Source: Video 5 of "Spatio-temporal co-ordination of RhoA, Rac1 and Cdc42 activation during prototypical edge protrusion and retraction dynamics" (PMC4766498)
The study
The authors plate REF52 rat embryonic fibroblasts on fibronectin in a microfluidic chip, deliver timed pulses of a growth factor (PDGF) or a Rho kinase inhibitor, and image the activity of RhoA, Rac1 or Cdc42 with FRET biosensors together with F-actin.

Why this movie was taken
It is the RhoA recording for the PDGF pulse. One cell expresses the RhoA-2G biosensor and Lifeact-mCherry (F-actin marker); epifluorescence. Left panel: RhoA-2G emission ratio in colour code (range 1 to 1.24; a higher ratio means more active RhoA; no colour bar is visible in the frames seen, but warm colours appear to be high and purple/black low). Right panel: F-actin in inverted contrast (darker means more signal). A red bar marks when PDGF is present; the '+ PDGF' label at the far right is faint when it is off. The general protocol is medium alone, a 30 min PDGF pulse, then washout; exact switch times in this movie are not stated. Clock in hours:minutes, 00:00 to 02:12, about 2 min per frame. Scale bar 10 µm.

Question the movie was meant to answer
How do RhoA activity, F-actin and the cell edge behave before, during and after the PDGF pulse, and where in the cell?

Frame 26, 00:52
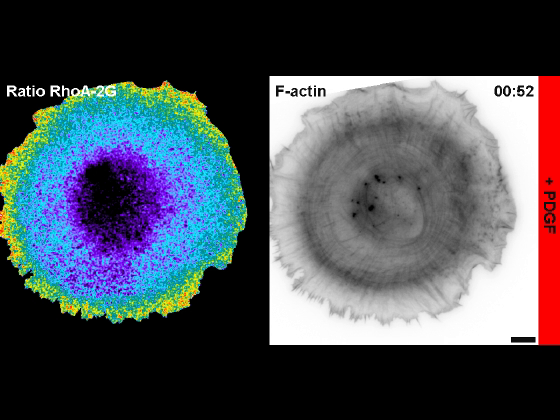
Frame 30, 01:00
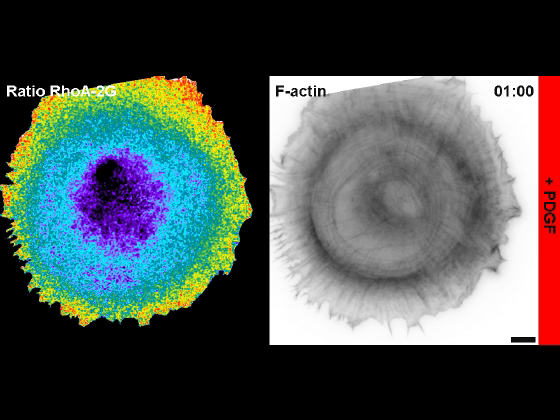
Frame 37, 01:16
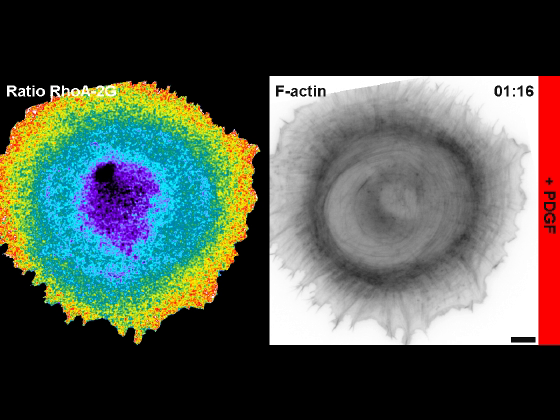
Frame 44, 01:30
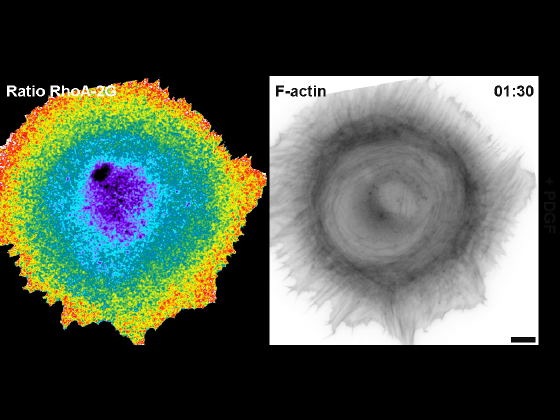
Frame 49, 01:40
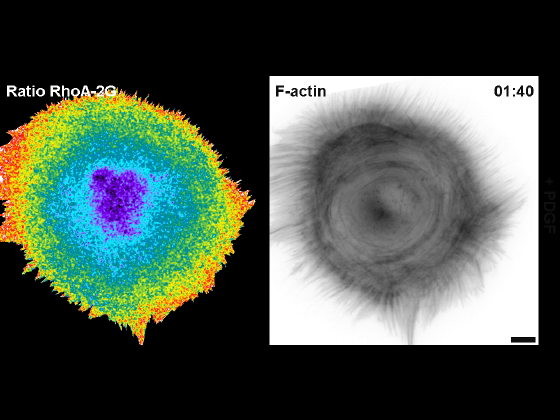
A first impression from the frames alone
A thin band of lower RhoA-2G ratio lies along the dense actin ring, separated from the low-ratio centre. Seen: from about 01:02 to 01:26 the ratio does not simply rise from centre to edge. Outside the low centre it rises, dips again in a narrow arc, then climbs to the high rim. The dip includes a small isolated low patch at the bottom and a faint arc on the right, and both appear to overlie the densest part of the Lifeact ring. Known: RhoA and Rho kinase are usually held to build and tension such bundles, so a local minimum there is unexpected. Inference: a mature ring may be maintained with little active RhoA, for example through slow myosin turnover, local RhoGAP activity or GEF sequestration on actomyosin, with RhoA activated outside it. Alternatives are a thicker ridge at the ring, or dense Lifeact-mCherry lowering Venus emission by FRET or bleed-through. The notes describe only a centre-to-edge gradient.

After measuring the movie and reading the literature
RhoA signal levels off beneath the actin ring
In one fibroblast held in a growth factor, the RhoA sensor reading stops rising just inside a dense ring of actin, with dips of under one percent in about a third of the ring's sectors, before climbing steeply to the cell edge; whether RhoA is truly lower there is untested.

The tests that would decide this cannot be run from the movie: raw donor and FRET images, an inactive RhoA sensor, and a cell without Lifeact-mCherry. What follows is one cell.

The first reader saw a thin band of low RhoA ratio along the dense actin ring while the cell stalled in PDGF. I turned the colours back into ratios with the bar in Fig. 4A and lined radial profiles up on the actin peak.

What is seen is mostly a shoulder. From frames 31 to 42 the ratio rises from the centre, stays at about 1.074-1.076 for roughly 16 pixels up to the ring, then climbs steeply outside it. The average has no trough. Dips pass 2 SE in held-out frames in 4 of 12 sectors: 0.0068 at lower left and 0.002-0.003 at right, 30 and 210 degrees. The upper-right arc and the straight bottom are not confirmed. Raw colour counts support the dips. Their radius follows the ring, about 3 pixels inside its peak.

The simplest account is that RhoA re-activates in the lamella outside the ring, so the ring marks that zone's inner border. The paper reports RhoA re-appearing at the leading edge during stalling, and its kymograph of this cell shows the step. The nearest other paper describes, in the same cell line with the same sensor, a RhoA band that matches the contractile lamellar network. Only the plateau's fit to the ring and the tiny dips are left as new.

Whether RhoA is truly low on the bundle is untested, and several results count against it. The other RhoA movie has no such inversion in 0 of 122 sector-frames. The Rac1 movie, with a different sensor, has local inversions in 18-26% of sector-frames against 32% here. Ratio and Lifeact are negatively related in most frames for all three sensors, although that measure is confounded. The plateau weakens as ring contrast falls in frames 44-48. The lower-left patch lies in a quadrant that was low at PDGF onset, though its earlier minimum was at other radii.

Some results count against a purely optical cause: mean profiles of Rac1 and Cdc42 show no plateau, compact Lifeact spots do not lower the ratio consistently, and ring contrast recovers after washout more than the plateau does. The rings in those other cells differ, so none of this is decisive.

Verdict: a shoulder with patchy dips under 0.7% in one cell; a RhoA-poor ring is not shown.

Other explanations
Percentages concern the small dips and overlap.
A) Truly lower active RhoA on the ring (first reader): about 12%. For: radius follows ring (r=0.72). Against: only 4 of 12 sectors, <0.7%, one cell, minimum inside the actin peak, none in S8 (0 of 122), similar local inversions with Rac1.
B) Remnant of an earlier low-RhoA zone, for the bottom-left patch only: about 25%. For: that quadrant was lowest at the periphery in frames 20-25. Against: in frames 22 and 24 its minimum lay at r=52 and 87, not at 71, and it was nearly absent in frame 28 (0.2e-3).
C) Lifeact-mCherry as FRET acceptor or crosstalk: about 20%. Compact spots give median changes from -3.9e-3 to +0.8e-3, and -9.7e-3 in a single-spot frame: inconsistent.
D) Thickness or background: about 35%. No donor image. The inactive Cdc42-2G ratio is flat (Fig. 3F,G), which argues against large geometry effects but does not test 0.5%, nor the RhoA sensor.
E) Decoding artefact: <5% for the dips (raw colour counts).
F) Channel shift: <10%; dips lie inside the ring at right/30 deg and at the opposite 210 deg.

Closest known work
PMC13068432 (opened by search terms), nearest: REF52 cells with RhoA2G and Lifeact show a RhoA activity band at the edge that correlates with the lamellar contractile actomyosin network. Same cell line, sensor and general pattern; spreading cells, not a PDGF pulse. Left as new: only the plateau ending at a circumferential ring, with dips of <0.7% in 4 of 12 sectors of one cell. 
PMC4766498 (source, opened): same cell, edge zone reported, no dip. 
PMC8418531 (opened by search terms): false ratio gradients from noise and background in thin regions; a known kind of artefact, not this geometry. 
PMC2603592 and PMC4592971 (RhoA FRET patterns): openings only, not opened. Four searches gave no title or opening describing a RhoA trough along an actin ring; weak evidence of absence.

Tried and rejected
Band-pass maps: show a blue ring, but any knee in a gradient makes one. Fine-scale actin-ratio correlation: main -0.086 vs -0.049 control, Rac1 -0.060 vs 0.004, Cdc42 -0.017, S8 -0.024; small. Partial regression on Lifeact: negative in most frames of all three sensors, confounded. Sector 'mean dip' in a check: contaminated by steep gradients, not used; the gradient columns are reported. Lifeact spots: inconsistent. Withdrawn from my first draft: the claim that the plateau vanishes while ring actin stays dense. In frames 44-48 ring contrast falls, and the high grey value at frame 50 follows a whole-cell brightness step, so this is not evidence against an optical cause.

